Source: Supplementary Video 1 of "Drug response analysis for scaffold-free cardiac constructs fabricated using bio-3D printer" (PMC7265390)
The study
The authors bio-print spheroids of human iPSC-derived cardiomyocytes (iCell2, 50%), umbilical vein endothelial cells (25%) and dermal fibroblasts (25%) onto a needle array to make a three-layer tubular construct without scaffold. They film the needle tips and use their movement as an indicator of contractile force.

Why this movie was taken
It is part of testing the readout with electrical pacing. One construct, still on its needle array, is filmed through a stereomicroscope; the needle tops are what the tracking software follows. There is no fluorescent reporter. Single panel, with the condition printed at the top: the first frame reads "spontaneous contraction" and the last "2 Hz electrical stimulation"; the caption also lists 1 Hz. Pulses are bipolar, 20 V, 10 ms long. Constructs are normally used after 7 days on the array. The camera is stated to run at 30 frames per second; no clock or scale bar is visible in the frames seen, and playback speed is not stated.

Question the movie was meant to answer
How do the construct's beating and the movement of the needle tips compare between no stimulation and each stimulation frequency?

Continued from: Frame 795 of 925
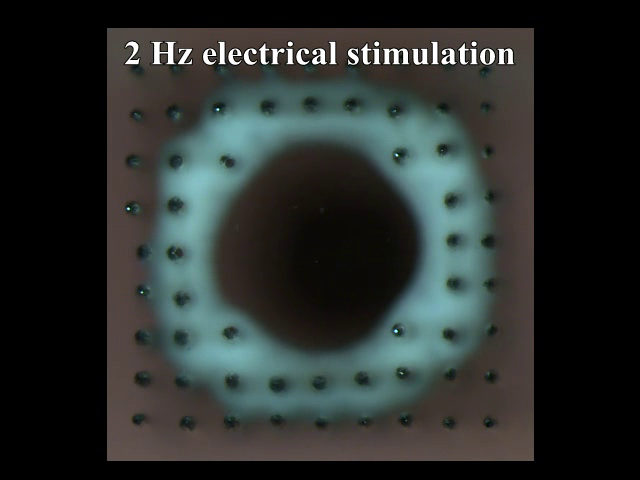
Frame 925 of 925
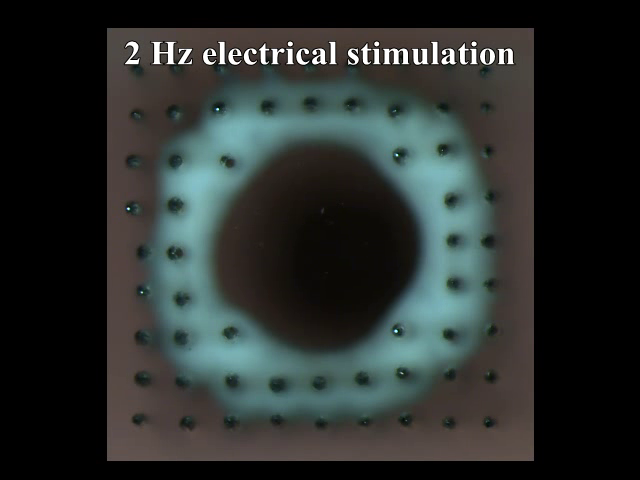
The muscle ring makes seven more small beats about 15 frames apart, then stops. After the last, peaking near frame 893, the wall relaxes and lies still to the end, although two more beats would have been due at 2 Hz. In this final 0.8 seconds of real-time playback the corner tips ease out almost to their unpaced resting position, further than between the 2 Hz beats. The residual shortening during fast pacing was therefore muscle that had not had time to relax, not a lasting change in the tissue.

The stimulator was probably switched off just before the clip ended; sudden loss of capture would look the same. The tissue's own next beat would not be expected yet, given its slow intrinsic rhythm. Up to this stop the beats remained uneven and about 40% of the unpaced size, with no sign of progressive weakening, so reduced force at 2 Hz looks like a steady response to rate rather than fatigue.

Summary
The tissue is a fused ring of human cardiomyocytes, fibroblasts and endothelial cells held on needles. It beats throughout: an action potential raises calcium, cross-bridges shorten the wall, and needle recoil with tissue elasticity restores it. The label changes near frames 312 and 618, with a brief editing fragment just before the first change. Unpaced, the ring makes four regular beats with onsets near frames 16, 102, 187 and 274, about 86 frames or 2.9 s apart at real-time playback. Each narrows the lumen by about 2 to 3% and pulls corner needle tips inward by about 1 to 4% of the needle spacing, while needles outside the tissue stay still. At 1 Hz it makes ten beats, 30 frames apart. At 2 Hz it makes smaller, uneven beats 15 frames apart, with incomplete relaxation between them, until about frame 893; it then rests to the end. The voltage and calcium steps are known from other work and are not reported here.

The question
The movie answers it. The intrinsic rate is about 21 beats a minute. The tissue follows pacing one beat per pulse at both 1 Hz and 2 Hz; pulses are unmarked, but the spacing changes from 86 to 30 to 15 frames with the label. Tip movement falls as rate rises: at 1 Hz it is about 80% of the unpaced beat, and at 2 Hz about 40% on average. Lumen narrowing falls in nearly the same proportion. The twitch also shortens, from about 0.5 s at half height unpaced to about 0.4 to 0.5 s at 1 Hz and 0.3 s at 2 Hz. This is one construct, so the size of the decline may not be typical.

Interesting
First, the slow rhythm may mean that the tissue was cool. In the same study's temperature movie, a construct at 27 °C beats about 21 times a minute with a twitch half-width near 0.5 s, much as here, whereas at 37 °C it beats about 41 times a minute with a half-width near 0.3 s. iPSC-derived cardiomyocytes generally slow as temperature falls (PMC10098744). Slow calcium removal in the cold would help explain the poor relaxation at 2 Hz. Moderately sure; repeat the pacing series at 37 °C with the medium temperature logged.

Second, beats at 2 Hz vary several-fold from one to the next, at first roughly alternating, and 1 Hz beats alternate by about a tenth. Calcium-driven or voltage-driven alternans (mechanisms reviewed in PMC11666346) or partial capture of the wall could each do this. Sure of the unevenness at 2 Hz, less so of the small 1 Hz alternation, which compression might mimic. Mapping calcium and voltage around the ring with marked pulses from 0.5 to 3 Hz would separate them.

Third, the needles do not report equally. Corner tips move several times further than tips midway along some sides, probably because opposing pulls cancel along a straight run of wall. Choosing tips could therefore change the apparent force. Sure of the difference, less of its cause; a mechanical model with measured needle stiffness, checked against the wall edge, would test it.

